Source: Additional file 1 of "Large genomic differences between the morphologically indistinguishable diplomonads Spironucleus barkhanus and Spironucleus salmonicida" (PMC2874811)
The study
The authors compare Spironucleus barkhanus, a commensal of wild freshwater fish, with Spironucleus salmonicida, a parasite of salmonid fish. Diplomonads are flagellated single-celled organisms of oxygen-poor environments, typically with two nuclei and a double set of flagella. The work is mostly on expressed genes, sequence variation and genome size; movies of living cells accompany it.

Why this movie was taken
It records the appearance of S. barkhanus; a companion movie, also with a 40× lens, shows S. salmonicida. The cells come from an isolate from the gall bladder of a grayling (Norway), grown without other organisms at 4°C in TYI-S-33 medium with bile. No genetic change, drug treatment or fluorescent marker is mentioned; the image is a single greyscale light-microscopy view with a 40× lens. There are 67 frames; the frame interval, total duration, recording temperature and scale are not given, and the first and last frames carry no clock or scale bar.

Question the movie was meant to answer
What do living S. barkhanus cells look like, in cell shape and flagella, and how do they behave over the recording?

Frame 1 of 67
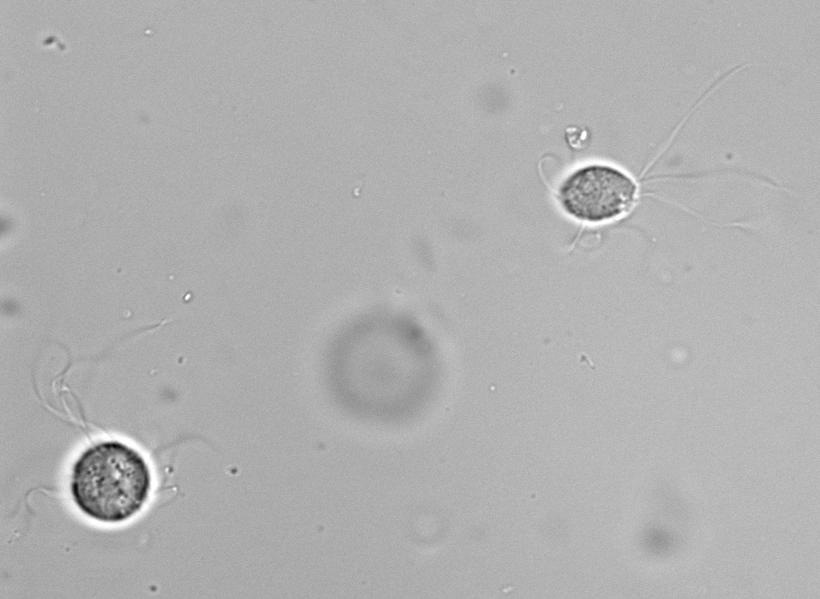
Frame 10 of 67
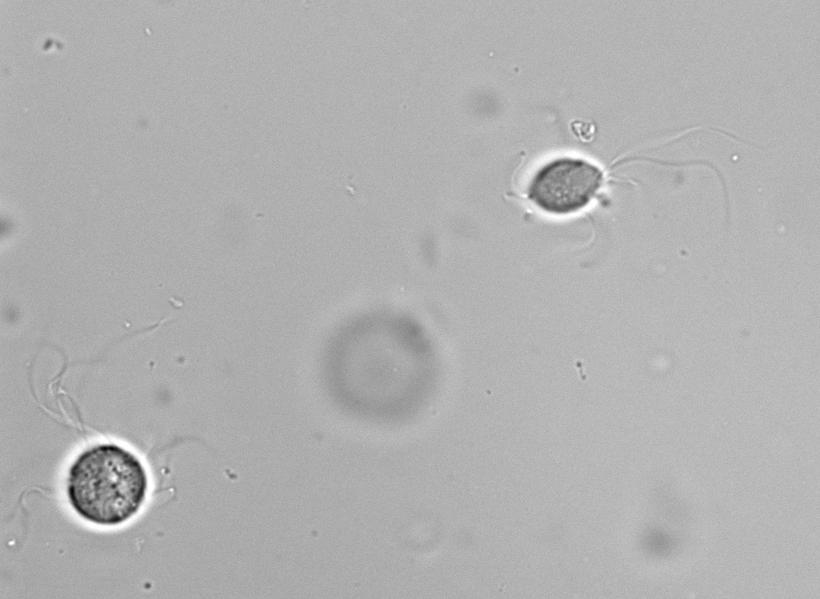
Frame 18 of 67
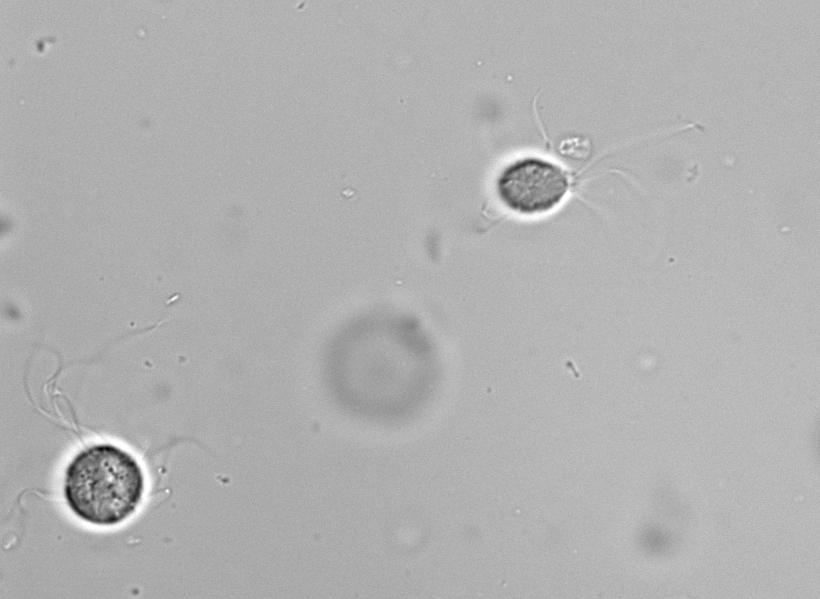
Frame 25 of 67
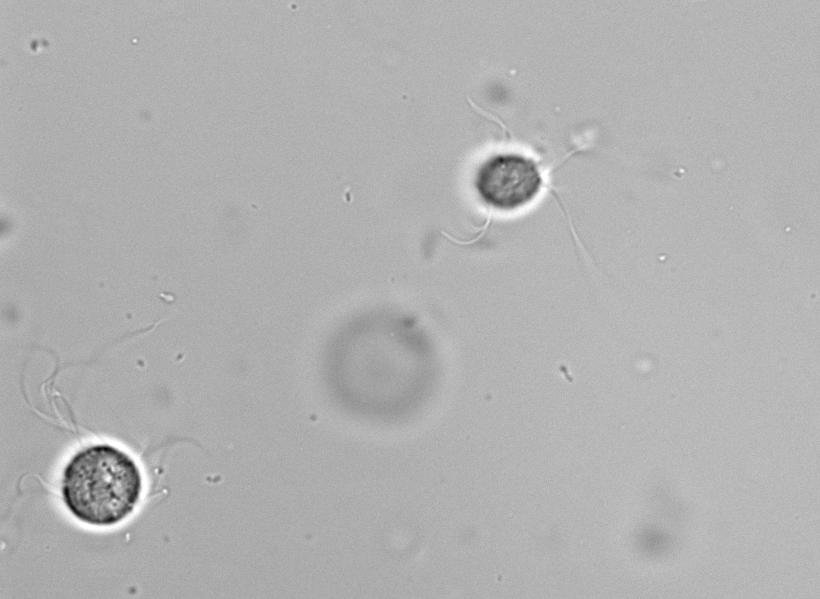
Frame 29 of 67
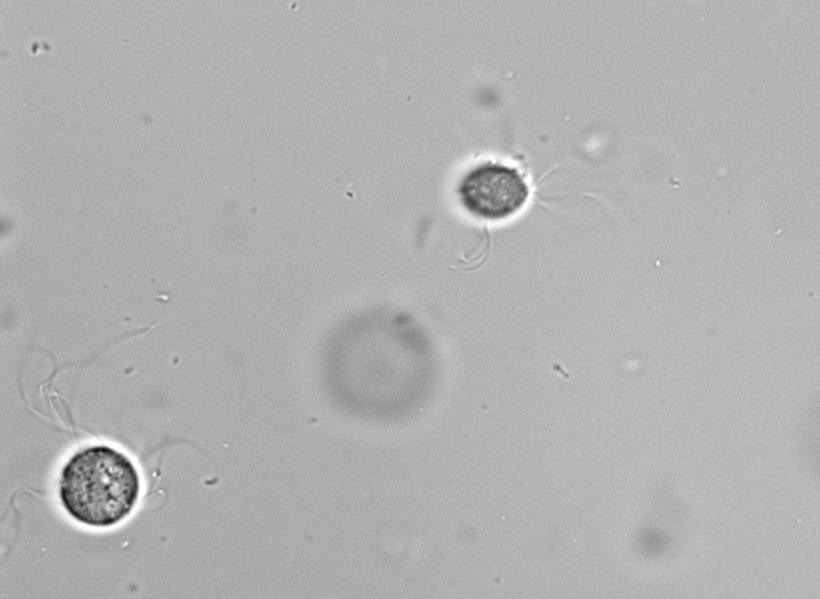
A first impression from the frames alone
Long flagella are immobile while short ones on the same cell still move. The long tangle keeps its shape from first to last frame while drifting with the body, so it is not obviously anchored to the glass. Short flank flagella arch and reopen (about 22-28), loop out and fold (about 32-43), and change again late. Selective loss of motility by flagellar class, or a rigor-like or mutually entangled state, would be unusual. Passive bending of the short flagella is still possible.

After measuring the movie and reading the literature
Rounded cell's tangled flagella sway but never beat
In one rounded, drifting cell a knot of long flagella keeps its layout and only sways when the body shifts, while separate flagella at the sides change shape in a few episodes, only one of which is clear of focus and frame-edge problems.

What cannot be settled comes first. The movie has one in-focus rounded S. barkhanus cell, no clock and no viability mark. Whether any of its flagella are actively driven was not tested.

Aligned on the body, the tangle at upper left keeps its layout in 67 of 67 frames. It does not visibly beat. Allowing for shift and rotation, neighbouring frames correlate 0.93 in the tangle and 0.75 in the swimmer's flagella; a simpler comparison, 0.93 against 0.12, exaggerated the gap because the swimmer itself moves. The tangle is not stiffly frozen: landmarks sway about 4-7 px relative to the body. In x, 6 of 6 landmarks step opposite to the body even after correction by spots inside it (r -0.27 to -0.60). This fits passive drag. Against it, no such lag appears in y, and 2 of 3 body spots show a much smaller residue of the same sign.

The side flagella change shape in three episodes. The left filament arches in about frames 22-26 and returns, with no change of focus. The right loop is open in about 32-42, but focus differs in that window. The left changes in 61-67 coincide with lower contrast in the tangle and with the frame edge. So 1 of 3 episodes is clear of these confounds. No episode is shown to follow body speed, yet three-dimensional rotation of a bent filament remains possible.

The long-versus-short division is not supported. A long untangled arch on the right is also nearly still, changing slowly. The left 'short' filament leaves focus and frame. About four strands are visible in the tangle, by eye, more than the two recurrent flagella.

I favour a quiescent or failing cell with mostly stopped flagella, some lying together, and perhaps one still bending (0.5). Wholly passive change is the close rival (0.37). In 0 of 3 other movies does the pattern repeat: the joined flagella on a round S. salmonicida cell reshape, and the 20x movies cannot resolve flagella.

The paper's passages mention only morphology and swimming; all three figures concern sequences or DNA content. The nearest opened result is Giardia, where ventral flagella keep beating in immobilised cells. Unequal activity among a diplomonad's flagella is therefore known in kind. What remains is one anecdotal cell.

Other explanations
1. No flagellum is active; flank changes are passive rotation, release or focal change. For: 2 of 3 episodes confounded; changes few and not rhythmic. Against: left arch with stable focus; no link to body speed; stiffness of an intact axoneme (established knowledge, not measured). Likelihood 0.37.
2. One flagellar class selectively stopped. For: the tangle is the longest visible structure. Against: about four strands by eye, more than two recurrent flagella; the non-tangled long arch behaves alike; the left 'short' filament runs out of focus and frame, so its length is unknown; bases unseen. 0.05.
3. Rigor-like stiff flagella. Against: the tangle sways and lags the body. Stiffness itself untested. 0.05.
4. Tangle fixed to the glass. Against: it drifts about 30 px with the body. 0.02.
5. Alignment artefact or repeated frames. Against: all consecutive differences similar and non-zero; lag survives body-spot correction. For: 2 of 3 body spots also show a negative step correlation (-0.48, -0.53), with small amplitude (step SD about 0.16 px vs 0.58-0.83 px for the tangle). 0.01 as the whole explanation.

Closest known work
Nearest: PMC6992383 (opened, passages). In Giardia trophozoites immobilised in low-melt agarose the ventral flagella kept beating, while transport could be measured in the other pairs. Same: a diplomonad with unequal motion of its flagella. Differs: healthy embedded cells, named pairs, no tangle or rounding.
PMC3150270 (opened, passages): PF16 knockdown gives slow, erratic Giardia ventral flagella with pauses. Same: intermittent motion. Differs: genetic defect.
PMC4863580 and PMC3916229 (opened, passages): flagella and cyst-related genes of S. salmonicida; no selective stoppage in the passages seen.
PMC2386477 (S. vortens): listed only, not opened.
Left as new: one S. barkhanus cell with a non-beating flagellar tangle beside possibly active free flagella; a single anecdote.

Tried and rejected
Ridge tracing jumped between crossing strands; not used. Crest-height traces of the left filament were contaminated by the halo. Left-patch correlations are halo-dominated and miss the visible arch, so they are no evidence of stillness. The first swimmer control (0.12) overstated the contrast and was replaced by a motion-tolerant one, whose search over shifts and angles raises both values. Right arch as an alignment control is weak: its position is noisy (step SD 2.57 px). Debris as a flow probe correlated only 0.11 and 0.16 with the cell, so local flow is unmeasured. A check partly failed. Literature searches found no matching report; only open titles and abstracts are searched.

